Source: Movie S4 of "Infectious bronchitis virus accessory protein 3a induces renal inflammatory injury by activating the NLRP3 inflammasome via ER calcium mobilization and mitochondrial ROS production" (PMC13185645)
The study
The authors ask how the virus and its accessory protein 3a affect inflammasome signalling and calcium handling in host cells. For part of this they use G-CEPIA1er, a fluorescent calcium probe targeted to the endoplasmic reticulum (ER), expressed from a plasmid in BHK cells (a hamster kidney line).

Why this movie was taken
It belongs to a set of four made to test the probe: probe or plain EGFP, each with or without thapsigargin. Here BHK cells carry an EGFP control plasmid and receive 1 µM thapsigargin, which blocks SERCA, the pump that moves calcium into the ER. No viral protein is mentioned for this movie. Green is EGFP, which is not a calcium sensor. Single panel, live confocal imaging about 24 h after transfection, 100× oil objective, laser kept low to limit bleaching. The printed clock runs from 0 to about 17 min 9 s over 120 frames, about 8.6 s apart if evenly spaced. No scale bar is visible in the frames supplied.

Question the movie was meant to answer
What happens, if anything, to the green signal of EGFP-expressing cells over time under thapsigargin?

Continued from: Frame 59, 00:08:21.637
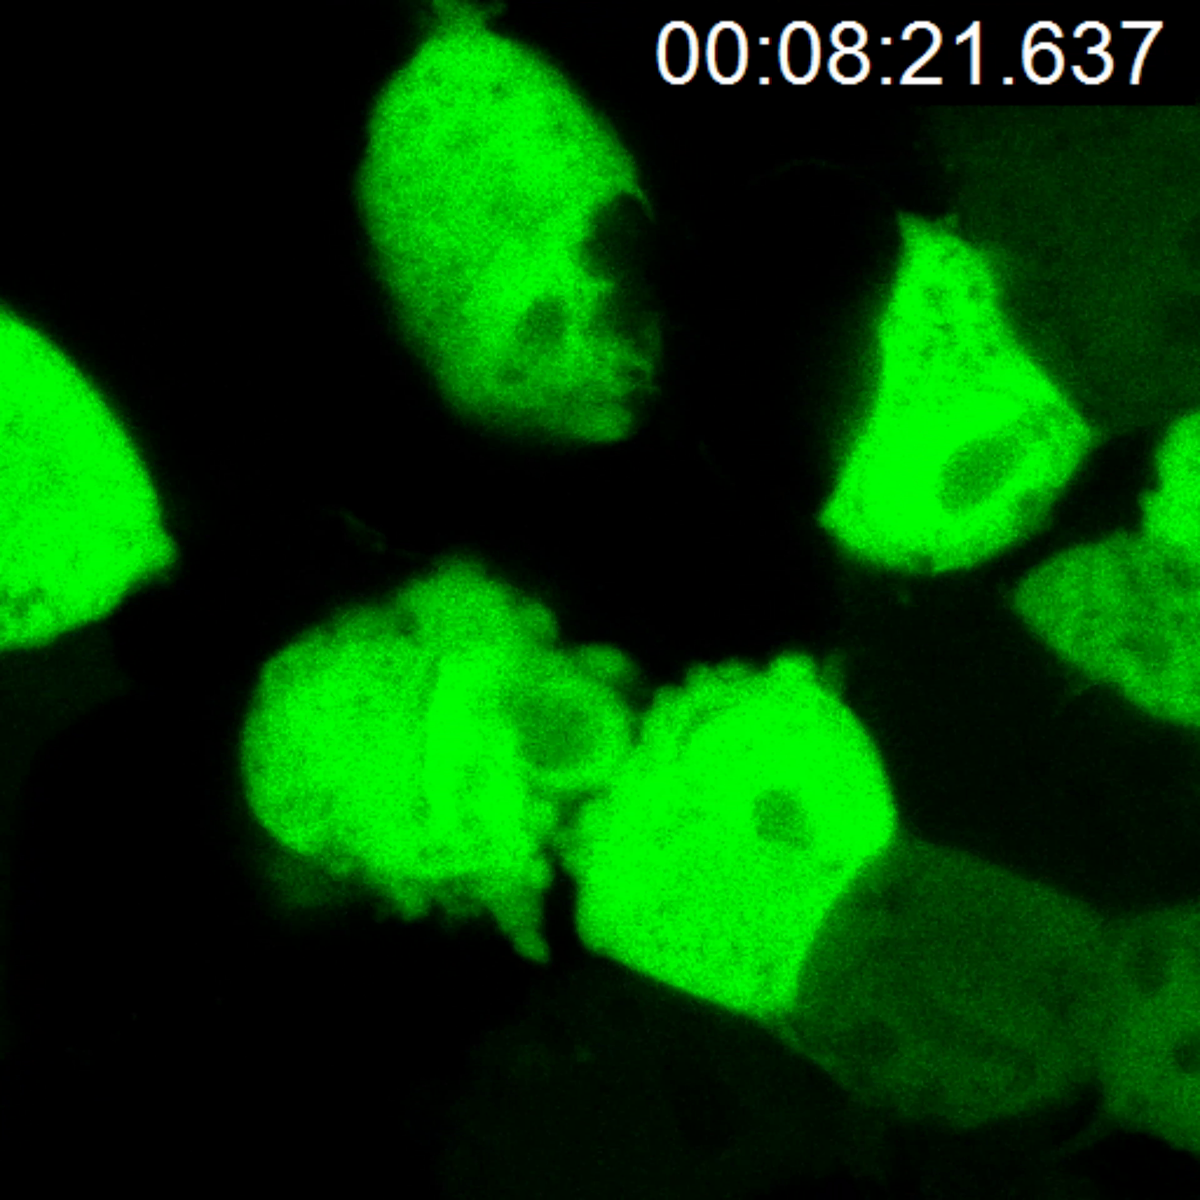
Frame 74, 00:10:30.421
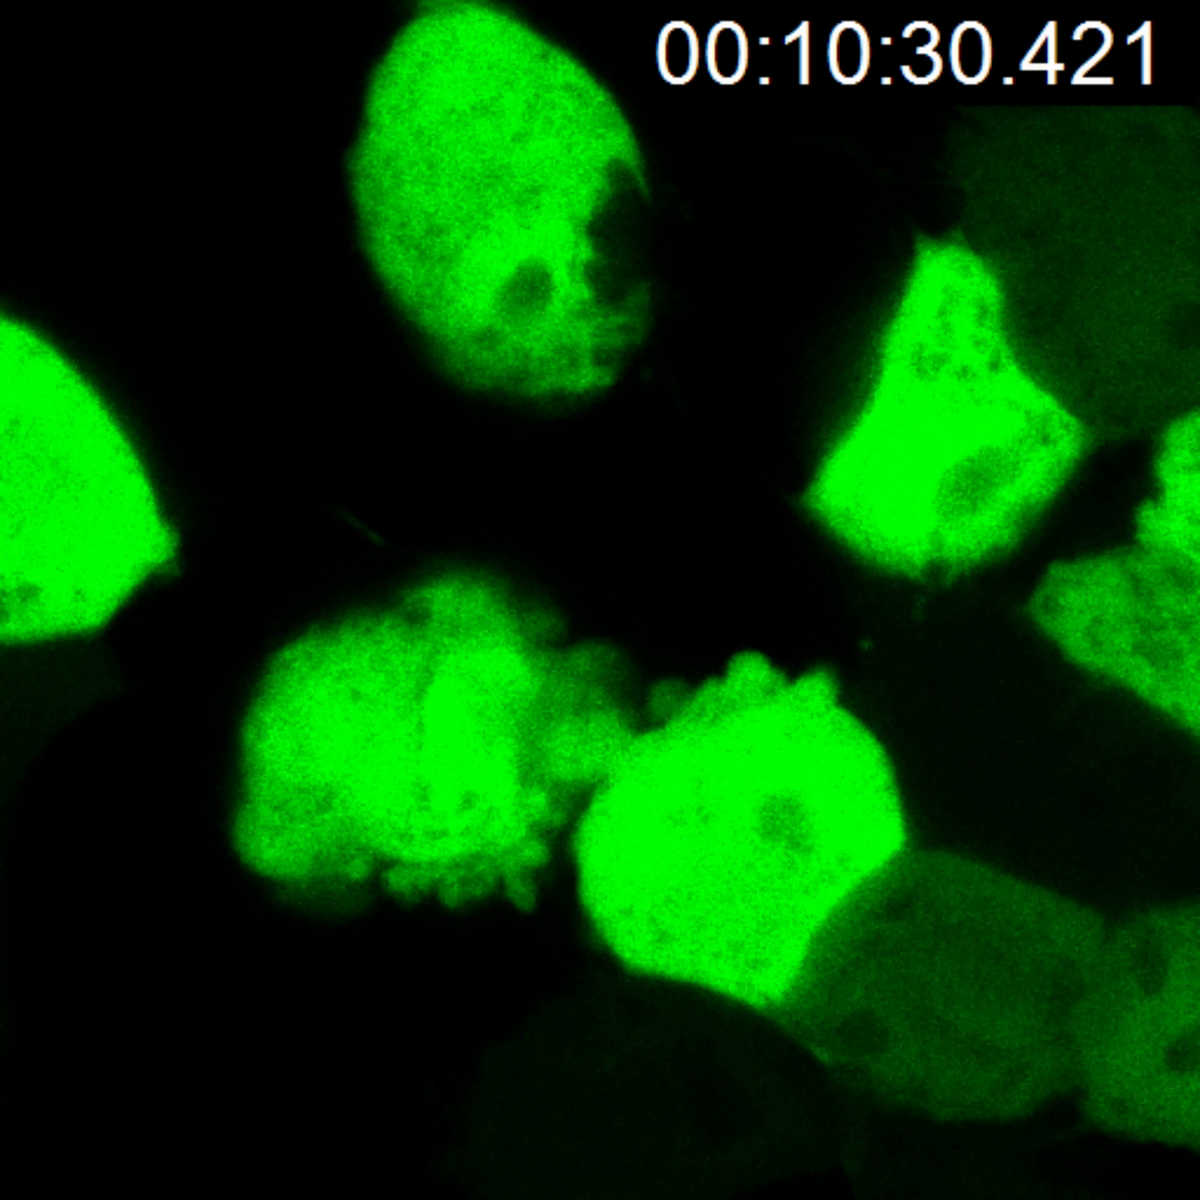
The touching pair keeps recycling its blebs rather than swelling steadily, so pressure and cortical repair probably still balance. The left cell's finger shortens, and by the end small round blebs crowd its lower margin while its outer lower corner bulges. The right cell smooths the side facing its partner and replaces the fine scallops on top with fewer, larger blebs, most distinct near the end. Its dim arc fades by about 9 min 30 s, as an old cortex would when actin disassembles beneath a bleb, though a focal shift could also hide it. The left cell's ringed lobe beside the contact blurs over the same period, suggesting it is moving out of the optical plane.

Blebbing is no longer confined to the pair: the bright cell only partly in view, behind the triangular one, pushes a rounded lobe from its side, distinct by about 9 min 10 s. The upper cell withdraws its lower end as its notch lengthens, and the triangular cell becomes flask-shaped, its gap-facing corner creeping outward. Contraction is therefore still uneven. The cells retain EGFP without general dimming, and its signal says nothing about ER calcium.

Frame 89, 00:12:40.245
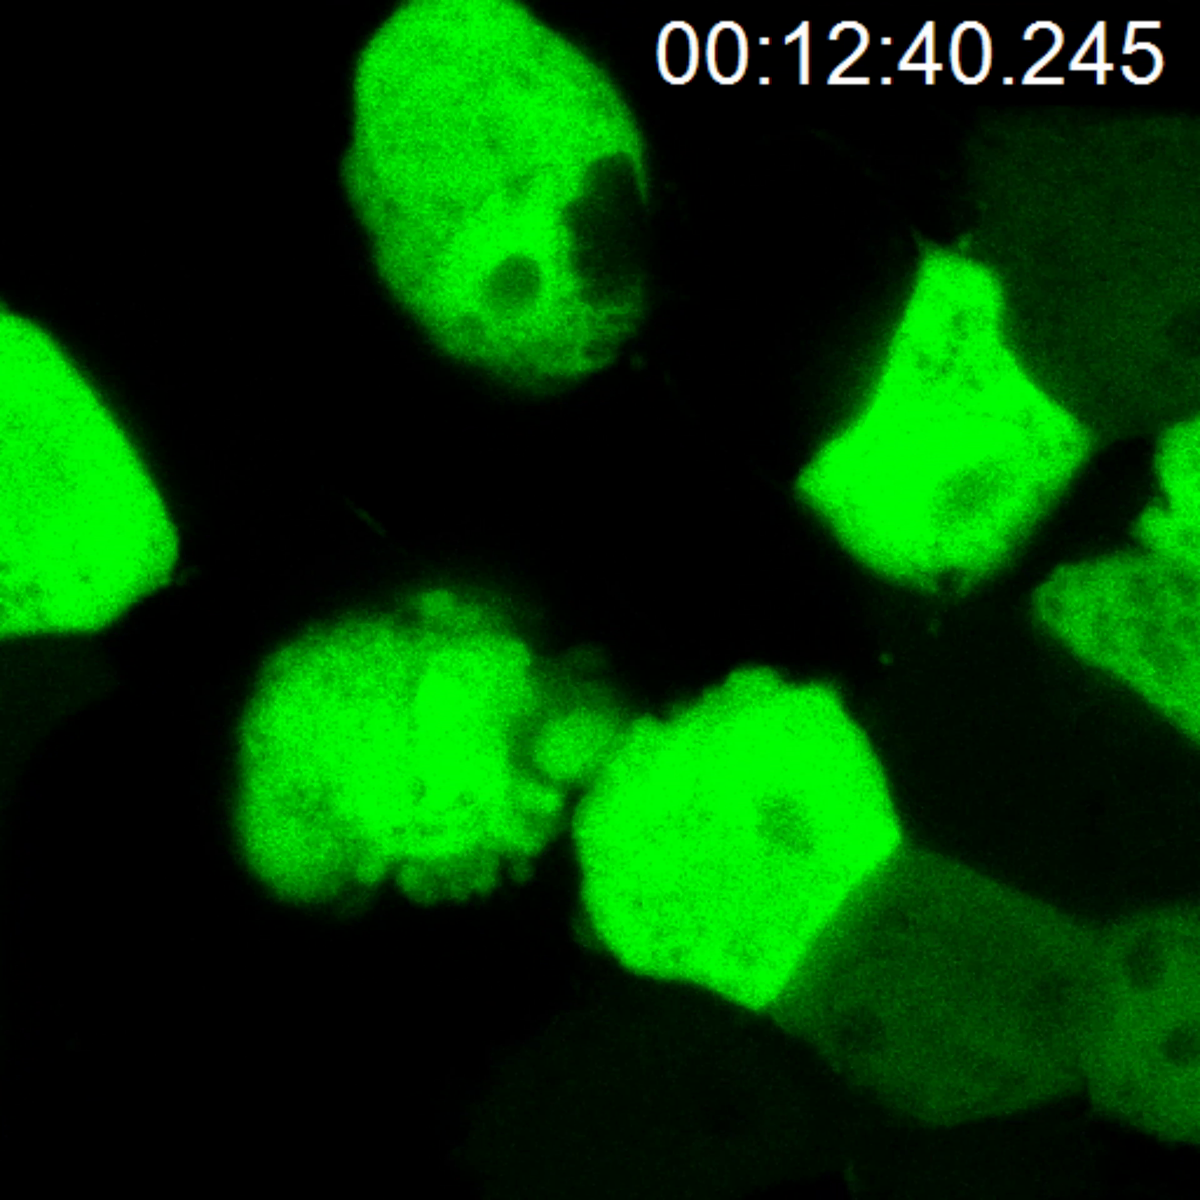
The right cell of the touching pair is now reclaiming its blebs, so its cortex is probably regaining hold of the membrane. Its large upper blebs sink gradually to low scallops, and its outline turns from round to angular, as if tension is drawn between anchored points. Its partner lags: the upper lobes shrink, but a round bleb beside the contact grows distinct in the last half minute, and the lower blebs broaden.

In the upper cell, the dark notch widens into an oval. A strand overhangs its upper end, but no bright wall of cytosol closes the outer side. The notch still holds dim EGFP, roughly a seventh of the neighbouring cytoplasm, which fades out near the cell's outline. That fits a very thin sheet, or cytoplasm above or below a bay, better than a sealed vacuole. The flask-shaped cell sharpens its gap-facing corner, while the cell at the far side of the gap rounds off its corner late, probably by losing an adhesion.

EGFP is still retained without general dimming despite all this reshaping. Recovering blebs argue against a march towards lysis, but thapsigargin's role remains open.

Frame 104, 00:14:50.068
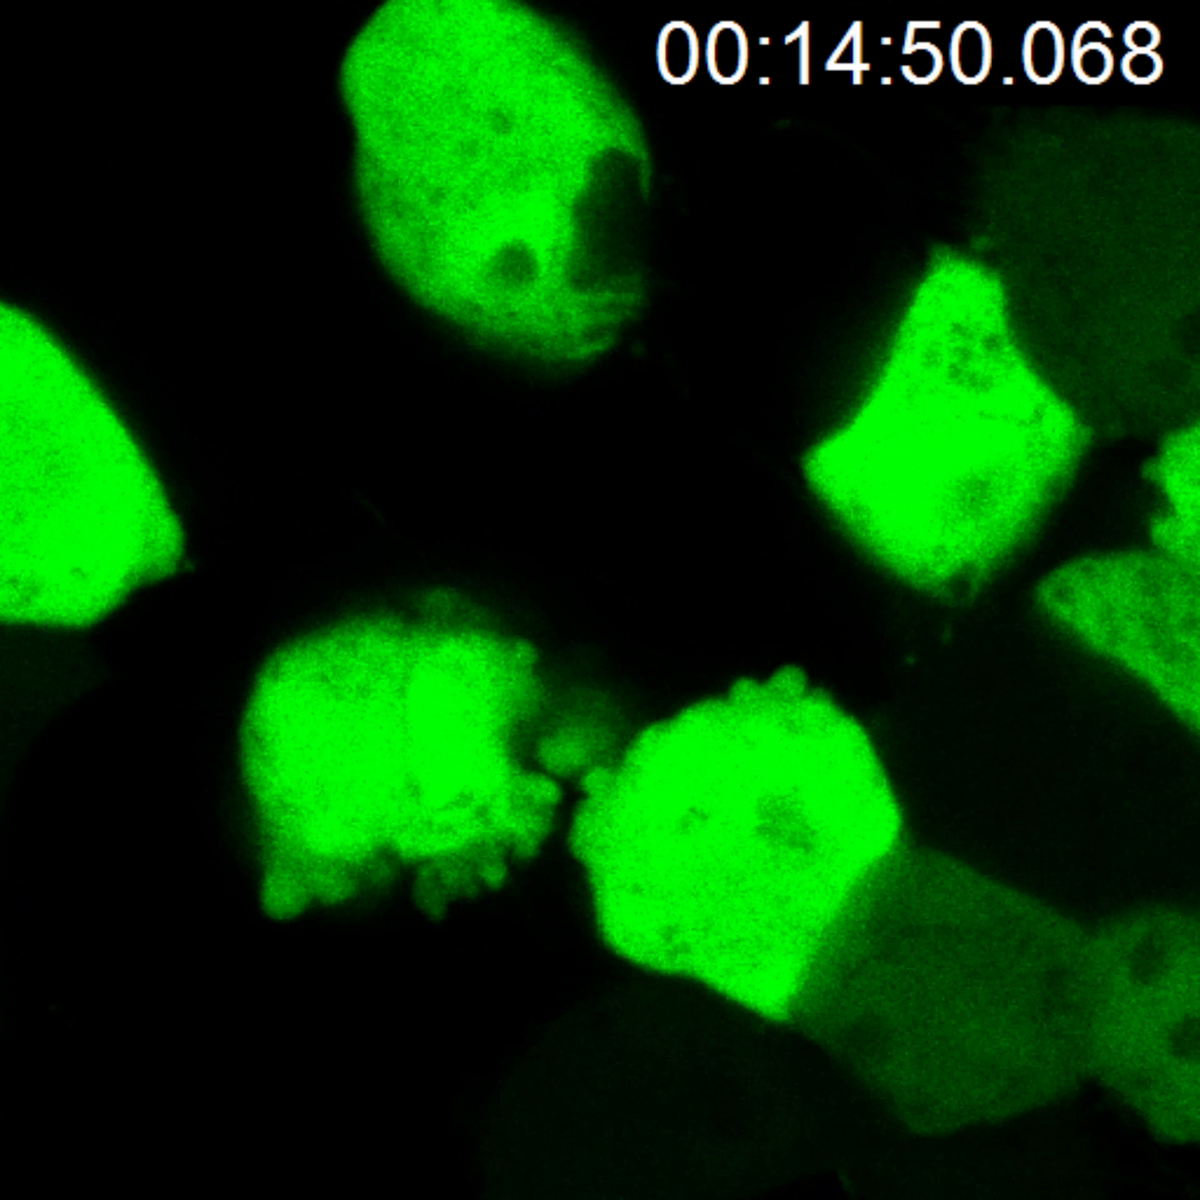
The touching pair swaps roles, which weakens my reading that the right cell was recovering: it starts blebbing again. Small round blebs rise along its upper margin after about 14 min and are distinct by the end, while the side facing its partner turns scalloped. Its cortex therefore probably cycles between holding and releasing membrane. Its tip also pushes against the dim neighbour, shifting their shared border.

The left cell meanwhile draws in the broad bulge at its lower outer corner, gradually from about 13 min, leaving small knobs at the old margin joined to the body by a dim, probably thin, apron. Its body brightens just above, as if EGFP-filled cytosol were squeezed back, although a focal change could add to this.

The upper cell withdraws its lower end further and bulges at the opposite, outer flank, and the cell across the gap pushes its blunted corner out again. EGFP remains in the cells without general dimming, so this reshaping still redistributes signal locally rather than losing it. Whether thapsigargin drives it stays unresolved.

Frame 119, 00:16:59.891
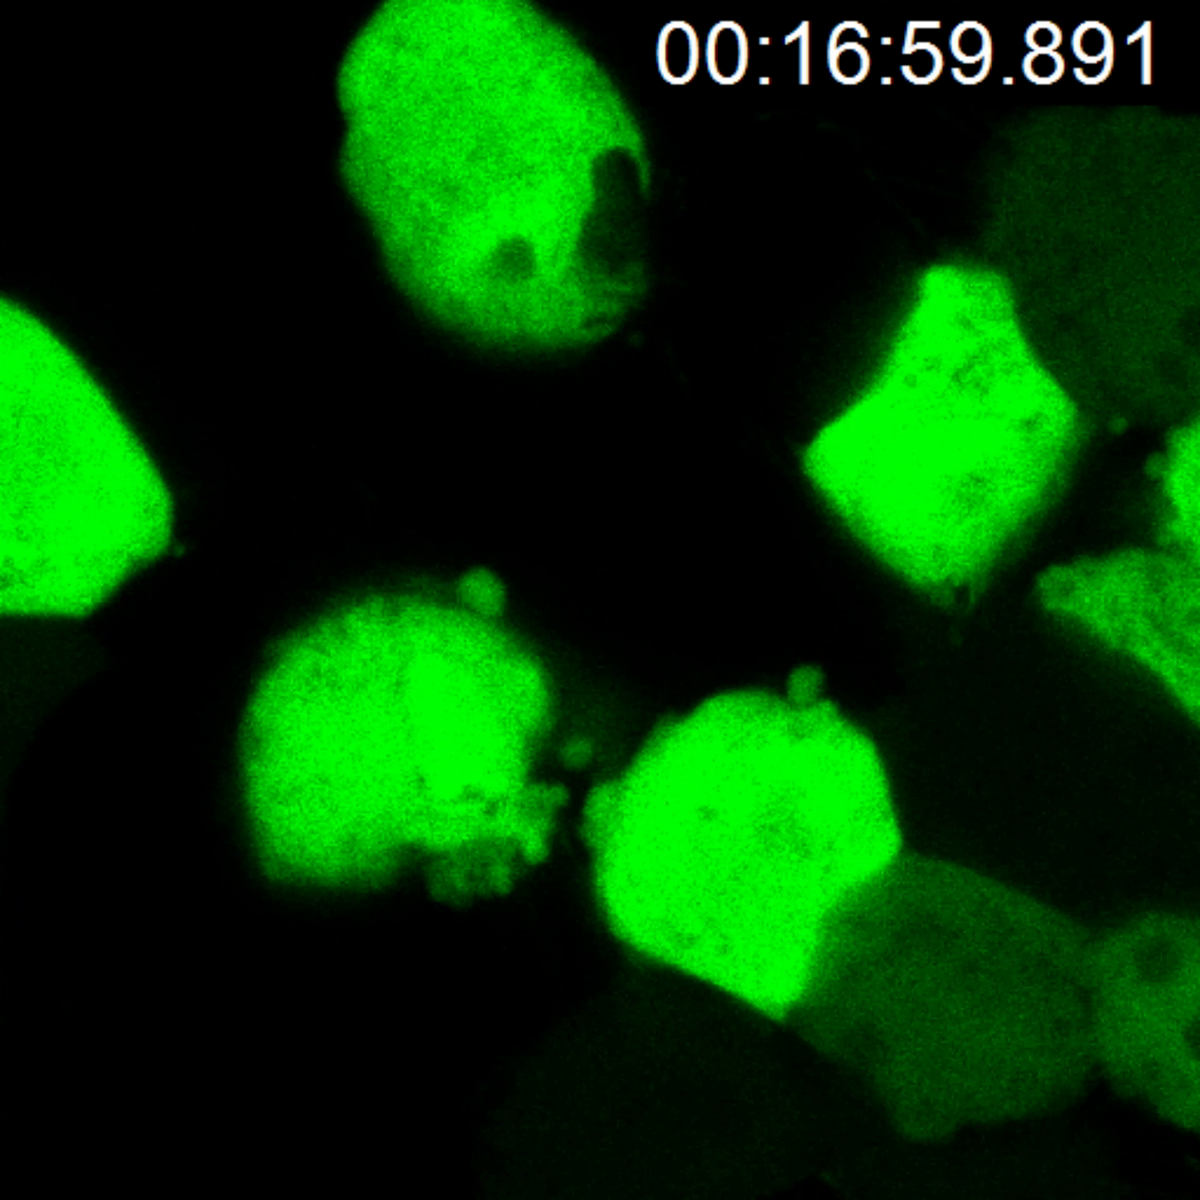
The pair's main bodies come apart in this plane while both cells go on blebbing with EGFP kept inside, so cortical release and repair persist to nearly the end of the recording. As each cell draws in and the bleb between them shrinks and dims, through retraction or leaving the plane, a narrow gap opens, clear by about 15 min 30 s. Any remaining contact must lie outside the plane or be too thin to see. The left cell takes in the small knobs at its lower outer margin, mostly by about 16 min 15 s, which supports the idea that they were joined to the body by a thin apron. It then raises a compact bleb from the dim lobe on its upper margin, first seen near 16 min 17 s and round by 16 min 34 s, although this may partly be the lobe moving into focus. The right cell smooths much of its upper margin but keeps one round bleb on a narrow base.

The upper cell rounds its frayed lower end, probably as adhesions release there, and the flask-shaped cell broadens its neck.

Across the cells, EGFP shows no general loss under thapsigargin, apart from small changes that saturation could hide. That fits a non-calcium-sensing control. A cell in the companion untreated EGFP recording blebs too, so blebbing alone cannot be assigned to the drug.

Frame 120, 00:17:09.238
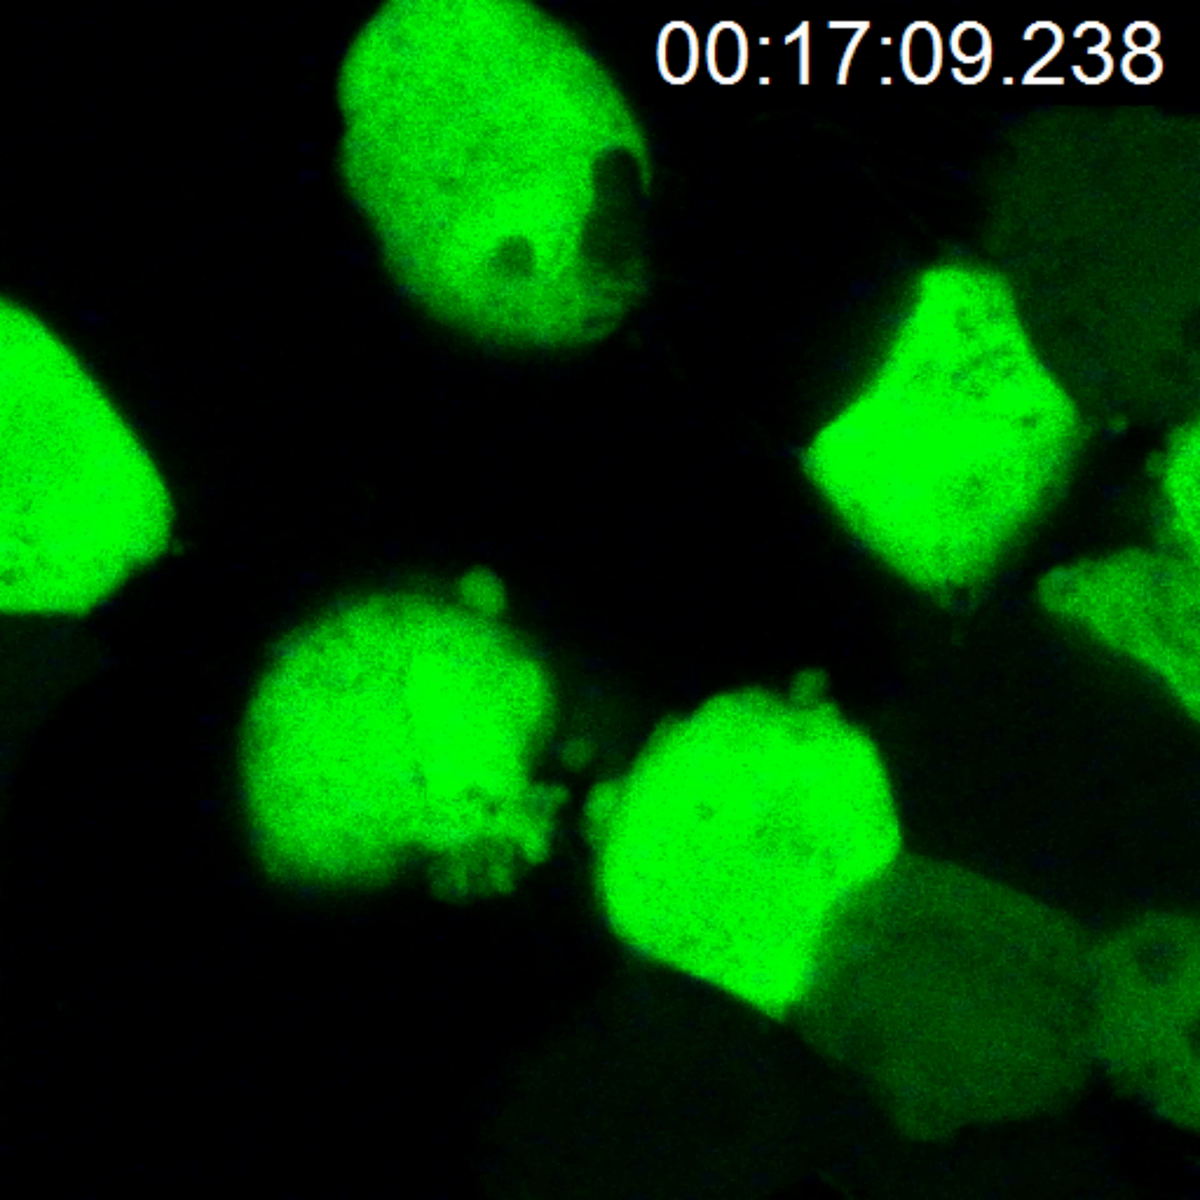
The cells do not visibly change state in these last nine seconds, roughly one frame interval, which is short compared with the slow shape changes and bleb retractions seen earlier. The round bleb on the left cell of the pair holds its size and its EGFP. The right cell's bleb and the small one between the cells look slightly dimmer, but the cell bodies dim slightly too in this last frame, so image compression may account for it and it is not clear evidence of retraction or EGFP loss.

The recording ends with EGFP still inside intact-looking cells and no general dimming. EGFP therefore stays broadly stable under thapsigargin while cell shape changes, though this says nothing directly about ER calcium or what caused the blebbing.

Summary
SERCA normally refills the ER with calcium against a steady leak. Thapsigargin blocks it, which should drain the store and raise cytosolic calcium, but EGFP reports neither. It shows instead where the cytosol and nucleoplasm are.

In these BHK cells, contraction and crawling begin within 1.5 minutes and are widespread: the upper cell, the bright cell and the pair each lose about a quarter of their footprint by the end, and even a very faint cell draws in its edge. The bright rounded cell narrows through a triangle to a flask shape. The right cell of the pair withdraws its tail by about 5 minutes. Blebs stand on the left cell by 4 minutes and on both cells of the pair by 6. One inflates in about 17 seconds, then is drawn in over minutes, as expected if pressure lifts membrane off the cortex and actomyosin reclaims it. Growth and retraction alternate to the end, and a gap opens between the pair's main bodies by about 15 min 30 s. The cells keep EGFP throughout, which argues against rupture. The drug's part in the reshaping is unresolved.

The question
EGFP shows no general loss over about 17 minutes in thapsigargin. Mean signal inside the upper cell rises about a tenth (170 to 190 on the 0-255 scale) and the bright cell's stays near 206-211. Saturation could hide changes in the brightest pixels, but two dim, unsaturated neighbours also end about a fifth brighter at fixed sites, probably through thickening or focus. The whole-image mean does fall by about a quarter, because the cells cover less of the plane, so whole-field intensity would mistake contraction for fading.

The companions complete the test. Untreated EGFP cells keep a whole-field mean of about 110. The ER probe falls by more than 99% with thapsigargin and by about 40% without it. Bleaching or drift may explain the smaller fall, and with EGFP stable, most of the larger one probably reflects ER calcium loss. Each condition is one field, and displayed intensities are clipped at both ends.

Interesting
Blebbing is strongest in the pair, but a bright cell partly in view also blebs from about 8-9 minutes, and one cell in the untreated EGFP movie blebs strongly. So blebbing does not require the drug. In another line (DLD1), store-operated calcium entry feeds expanding blebs, and 1 µM thapsigargin raises cytosolic calcium and enlarges blebs [PMC7817837], so the drug could still amplify it here. Untreated EGFP cells kept their total footprint, whereas these shrank; that difference is suggestive, not proof. Compare many fields with vehicle and low light, add blebbistatin or an Orai blocker, and image cytosolic calcium with a red sensor.

The upper cell gains a dark notch by 4 minutes. It still holds dim EGFP and has no closing outer wall, which favours a thin sheet or bay over a sealed vacuole. Z-stacks with a membrane dye would decide.

The dark oval I called a nucleolus fades from the flask-shaped cell by 14 min 50 s. In the left cell it sits in a ringed lobe at 8 min 21 s and is later lost from view, which weakens the nucleolus reading there. Movement out of focus is likeliest, and nuclear displacement or a vacuole is possible. DNA and nucleolar markers with z-stacks would test this.

